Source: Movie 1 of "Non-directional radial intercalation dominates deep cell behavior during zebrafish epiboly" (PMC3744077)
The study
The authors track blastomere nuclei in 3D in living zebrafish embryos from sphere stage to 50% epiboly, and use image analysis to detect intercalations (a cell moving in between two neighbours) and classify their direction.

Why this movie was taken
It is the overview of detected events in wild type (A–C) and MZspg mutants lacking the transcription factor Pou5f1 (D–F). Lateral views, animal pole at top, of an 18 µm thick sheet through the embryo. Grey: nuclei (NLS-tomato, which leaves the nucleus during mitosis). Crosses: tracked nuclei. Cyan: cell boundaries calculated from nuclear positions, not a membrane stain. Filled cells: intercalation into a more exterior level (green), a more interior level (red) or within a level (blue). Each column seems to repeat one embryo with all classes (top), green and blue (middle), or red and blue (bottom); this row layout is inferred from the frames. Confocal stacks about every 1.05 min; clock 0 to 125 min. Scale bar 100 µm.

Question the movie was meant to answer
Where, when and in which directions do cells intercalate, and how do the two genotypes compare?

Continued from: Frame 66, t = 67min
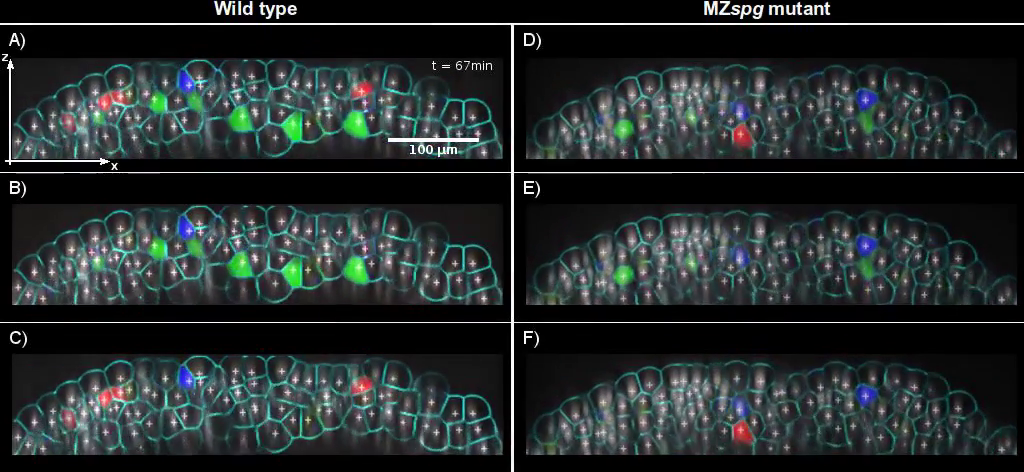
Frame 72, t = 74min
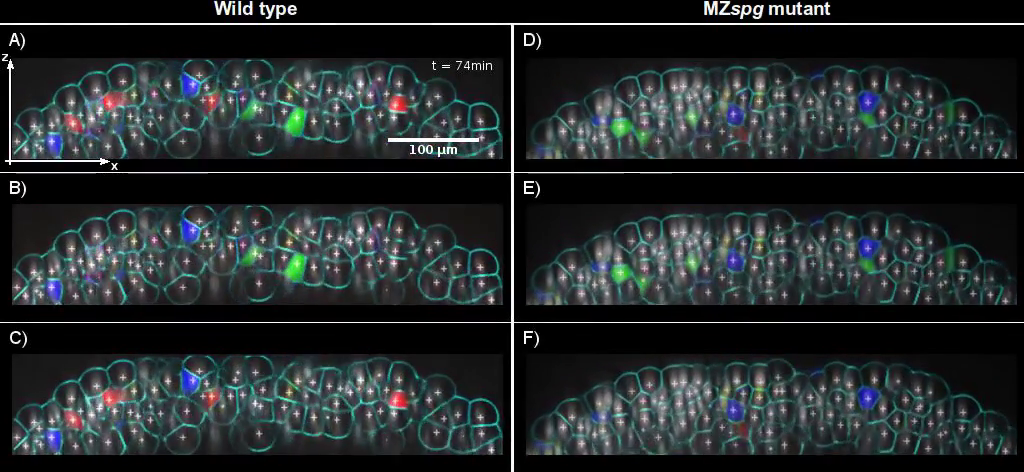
Wild-type deep cells turn part of the outward burst into real displacement, while inward moves begin again beside it. Of the deep cells scored outward beneath the animal-pole region, one climbs about 10 µm, mostly by 70 min, and narrows as it meets packed cells above; another rises several µm. A nearby cell scored inward at 70 min sinks roughly 5–10 µm, so opposing moves again run almost side by side, as if cells were sharing released space. A flank cell scored inward at 68 min sinks only slightly. Outward marks drop to two by 74 min. The large flank cell loses its mark by 72 min without rising, just as close-packed nuclei appear around it, probably through division or retracking. Basal outlines vanish too abruptly there to show thinning.

In the MZspg embryo, the inward mark fades by 74 min while a within-level cell appears directly above it. The flank's outward cell has crept up only about 7 µm in 15 min, with another nucleus now close above it and a small outward neighbour joining it: it is moving outward, but slowly.

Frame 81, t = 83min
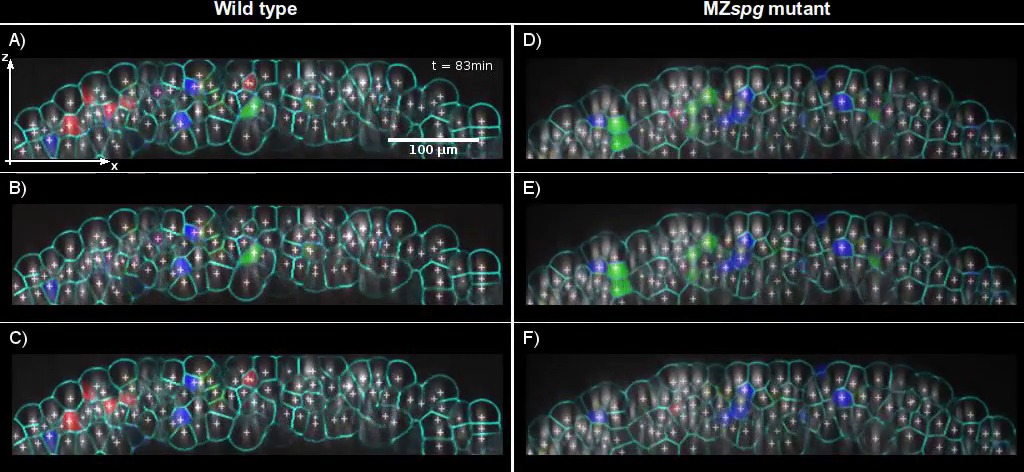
Wild-type deep cells swing from outward back to inward insertion, mainly on one flank. The narrowed outward cell loses its mark by 75 min; the other stays marked but barely rises further, so that burst has stalled. On the flank, one inward cell sinks only several µm and gains an inward-scored neighbour by 77 min, while a cell in the outer row above is scored by 81 min. Near the animal pole, a cell is scored inward at 80 min directly above the remaining outward cell, so opposing moves again meet. A shared loss of space or local crowding may drive this clustering. The cap stays multilayered.

The MZspg embryo now has more outward-scored cells than wild type in this sheet. On the shoulder near the animal-pole region they form a column by 79 min, and at 83 min a second cell about 20 µm higher is scored while the earlier one keeps its place, so outward scoring has spread upward through neighbours rather than one cell having jumped. The flank's outward cell has gained about 11 µm in 24 min, slow but steady. At 83 min a deeper neighbour is scored outward directly beneath it, by division or a separate insertion.

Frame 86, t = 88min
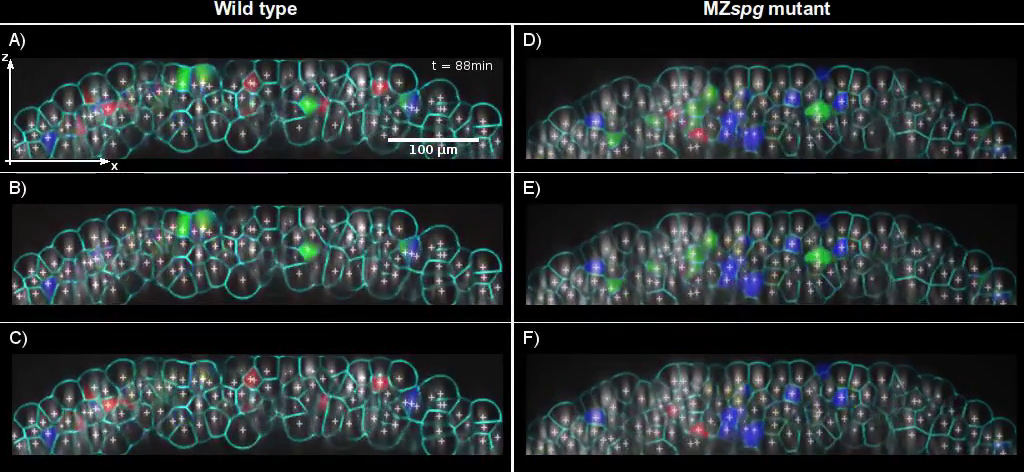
Wild-type deep cells restart outward insertion at the animal pole while inward moves continue, so exchange stays two-way. Beside a within-level cell in the outer row, one cell is scored outward at 85 min and a second on its far side by 87 min. The cell between narrows, probably as they crowd it, and neither climbs visibly further. On the opposite side, a deep outward cell and an adjoining inward one begin at 86 min, again pairing opposing moves. The flank's inward cluster subsides as its largest cell loses its mark by 88 min, and the cap doesn't visibly thin.

The MZspg embryo now shows more convincing radial movement: a cell scored outward at 84 min appears to rise roughly 5–10 µm, mostly by 86 min, wedging between two within-level cells, one of which then narrows. The loss of Pou5f1 therefore needn't prevent outward displacement. Within-level exchange also spreads among deep cells by 87 min. The flank's stacked outward pair is already one marked cell at 84 min, which weakens the division reading.

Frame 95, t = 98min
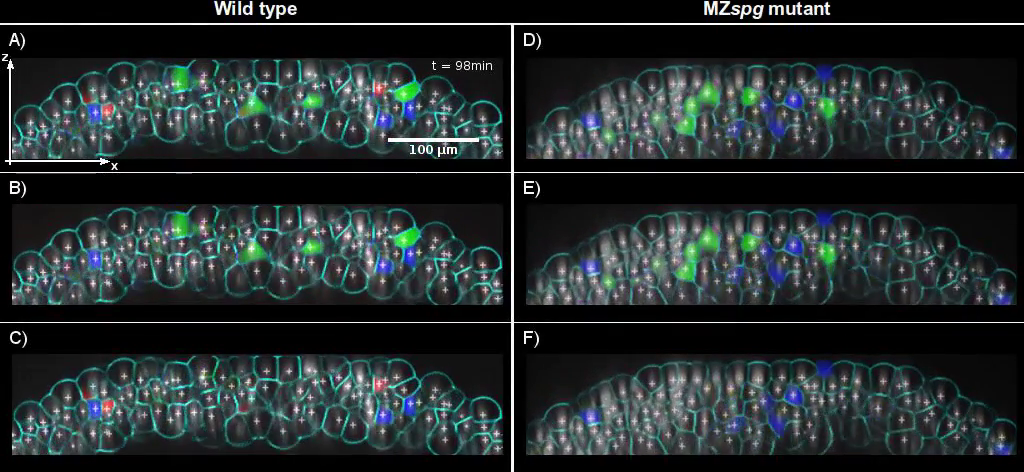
Wild-type deep cells turn towards outward insertion again as inward marks decline, though opposing moves still meet. On the flank, an outward sliver visible at 89 min broadens and rises several µm beneath the outer row, beside an inward-scored cell; two within-level cells lie directly below by 91 min, as if sharing released space. A deep cell begins moving outward at 95 min beneath another inward cell, whose mark ends by 98 min. Near the animal pole, the outward pair drops to one. The cap stays multilayered, so thinning isn't evident.

The MZspg embryo now leans outward more strongly: its inward marks end by 93 min as a third outward cell extends the earlier column. That lower cell rises perhaps 5–10 µm while those above hardly move, suggesting crowding or persistent contacts. Another outward pair becomes one by 98 min; its lower member may have climbed about 15 µm, although a changed track is possible. Outward events are thus at least as common as in wild type, but sustained displacement remains uneven.

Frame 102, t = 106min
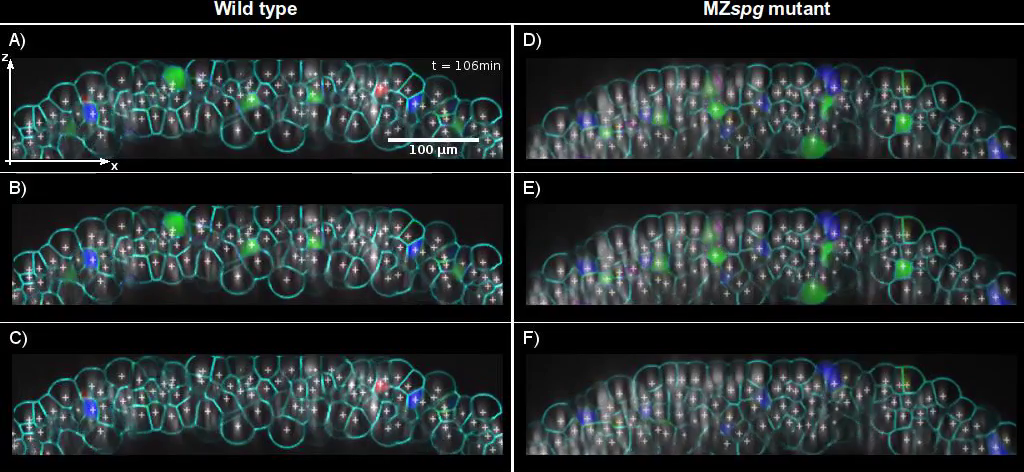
Wild-type deep cells still lean outward, with modest gains, and the cap now begins to thin from below. In the centre the deepest tracked nuclei lie some 5–10 µm higher than at 97 min, and nuclear fluorescence beneath them dims while the surface keeps its level, as expected if the yolk domes up under the deep cells. The two deep cells scored outward beneath the animal-pole region rise roughly 5 µm; one shrinks by 104 min, probably squeezed by packed neighbours. The outward cell in the outer row broadens into a full rounded outline by 106 min, as expected if it settles among surface neighbours, though movement into the sheet would look similar. The flank's outward cell loses its mark by 106 min without further rise, while one nearby inward mark persists.

In the MZspg embryo, outward exchange spreads as within-level marks decline, and its base stays deep. A fourth cell joins the outward column at 100 min and broadens without rising, but by 105 min only it and a faint cell above remain, too abrupt for synchronous migration. A large basal cell is scored outward from 103 min and a flank cell at 105 min; neither has clearly climbed. Another outward cell narrows to a sliver beneath the outer row. Frequent contact changes still yield little displacement, perhaps because cells release old contacts slowly.

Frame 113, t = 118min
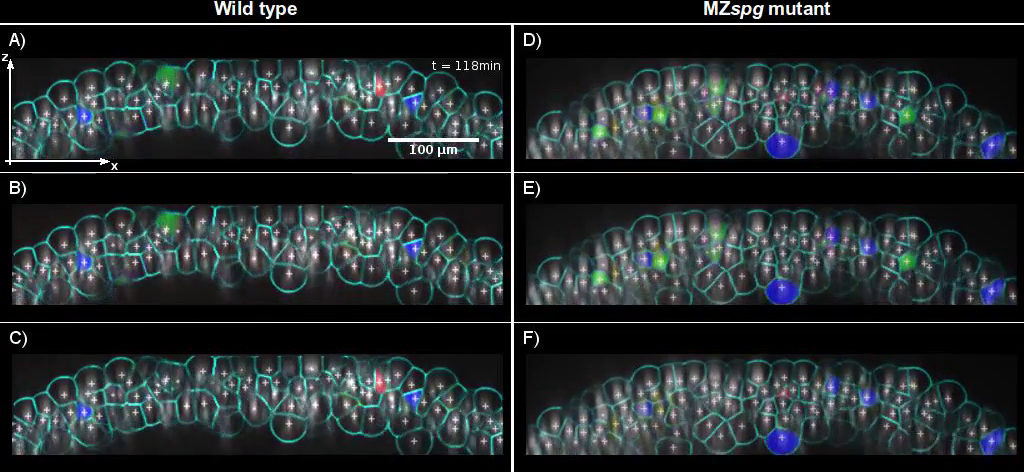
Wild-type blastoderm keeps thinning at its centre as outward exchange subsides beneath the animal pole. Basal cells drop out of the centre, and untracked nuclear fluorescence retreats from the same place, leaving an arched, dark space beneath; lost tracks alone wouldn't do that, so the yolk dome is probably rising there, although cells could also be leaving the sheet sideways. The two deep outward cells lose their marks by 110 min without rising further, so their climb has probably stalled against packed neighbours. The outer-row cell keeps its place and its mark, as expected if it has settled at that level. The remaining inward cell elongates but doesn't descend, and a within-level pair on the flank is back to one marked cell by 113 min.

MZspg cells now show more outward insertions than wild type in this sheet. The large basal cell rises about 10 µm and narrows by 110 min as a neighbour occupies the space beside it, and its mark ends by 111 min. The flank cell rises about 5 µm. Both outward moves now look real, though modest. The mutant's central base also begins to lift, later than in wild type. The upper sliver and the column's lower cell lose their marks, however, while within-level exchange returns. A large basal cell is suddenly scored at 118 min, probably newly tracked or newly in the sheet.

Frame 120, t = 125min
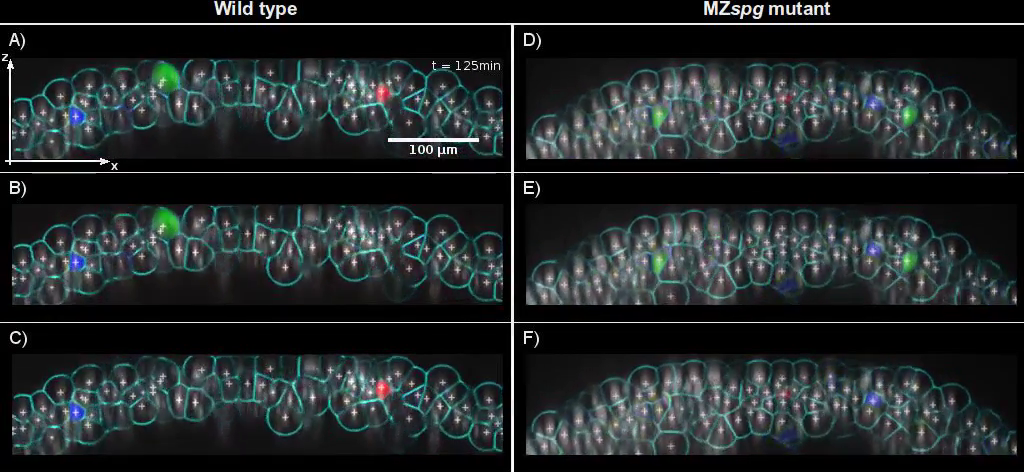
Wild-type deep cells end the sequence still moving both ways, in a centre that has visibly thinned. Its deepest tracked nuclei now lie nearly 20 µm higher than at 97 min, and the space beneath holds little nuclear fluorescence, as expected once the yolk domes upward. The inward cell rounds up and sinks perhaps 5 µm, so its elongation was probably a slow squeeze between neighbours. The outer-row cell broadens and stays at the surface; in other work, deep cells that reach the exterior layer normally stay there, probably held by adhesion to the enveloping layer (PMC2700972). One within-level cell shifts several µm along the flank; the other loses its mark by 122 min.

In the MZspg embryo, insertions drop sharply around 122 min. Two outward and two within-level marks end together and the large basal cell loses its tracked nucleus, so its score is doubtful. Events also become few in wild type, so the decline probably reflects the end of the recording, when too few later time points remain to classify a move, rather than arrest. The two remaining outward cells don't rise.

The mutant's base has lifted too, by roughly 10 µm, but its centre still holds several tightly stacked nuclei, whereas much of the wild type's is about two deep. Without Pou5f1 cells still exchange levels, while thinning runs late; one sheet per genotype can't link the two.

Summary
Zebrafish deep cells adhere loosely, so they can squeeze between neighbours by making and releasing contacts. In other work, radial exchange of deep cells, triggered by expansion of the enveloping layer, drives thinning during doming (PMC5364273). Here wild-type cells intercalated from the first minutes; in this sheet inward and within-level events came first, and outward ones were clear by 17 min. Direction then fluctuated, with outward groups around 28 and 67 min and an inward cluster around 83 min. Several cells rose or sank 10–20 µm, and one climbed 25–30 µm from the cap's base between 41 and 52 min, but many marks ended within minutes with little displacement.

MZspg cells were nearly inactive until about 22 min and became more active from 36–41 min. Some rose about 10 µm, often slowly. Late on, the wild-type centre thinned from below: after 97 min its deepest tracked nuclei lay nearly 20 µm higher, and nuclear fluorescence beneath them faded, so lost tracks don't explain it. The mutant's base lifted later and less, in line with its known epiboly delay (PMC3958507).

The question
The movie answers this partly. Intercalation occurs mainly among deep cells, from the animal-pole region to the flanks, and occasionally in the outermost row. All three directions occur in both genotypes, often at once, so losing Pou5f1 doesn't abolish radial exchange. The paper's companion whole-embryo rendering makes the comparison firmer: by an approximate count, wild type had about 2.5 times as many marked events at 25 min and twice as many at 46 min, and the genotypes were level by about 100 min. Inward events matched or exceeded outward ones throughout in wild type, so no outward bias appears. More than half of mutant events stayed within a level later on, against roughly a third to under half in wild type for most of the recording. The mutant's lead in outward events at 83 min is particular to this sheet.

Counts aren't normalised to tracked cells, each genotype is one embryo, and tracking coverage grows in the mutant, so rates remain uncertain. Events drop in both embryos over the last 10–15 min, probably because the recording ends.

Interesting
First, wild-type thinning coincides with two-way exchange rather than an outward stream, and opposing moves often begin side by side (24, 44 and 74 min). Cells may swap places locally while a small net imbalance, or spreading imposed by the enveloping layer and yolk, thins the tissue. Confidence is moderate, since chance pairing is possible. Compare pair distances in full 3D tracks with randomised positions, and relate net flux to local thickness.

Second, some mutant outward moves are slow rather than absent: a deep cell gained about 12 µm in 20 min and a flank cell about 11 µm in 24 min, whereas the wild-type basal cell rose 25–30 µm in about 10. Cells may gain new contacts but release old ones slowly, perhaps through altered E-cadherin turnover. Confidence is low to moderate, because other mutant cells moved 10 µm in under 10 min. Measure speed per event with a membrane marker and E-cadherin reporter, then try restoring E-cadherin trafficking.

Third, close-packed nuclei, probably daughters, appear near some exchanges (wild type, 41–44 min). Division may loosen or crowd contacts and trigger intercalation. Confidence is low because new tracking looks similar. Use a persistent chromatin label such as H2B to time divisions against insertions, then block mitosis briefly.

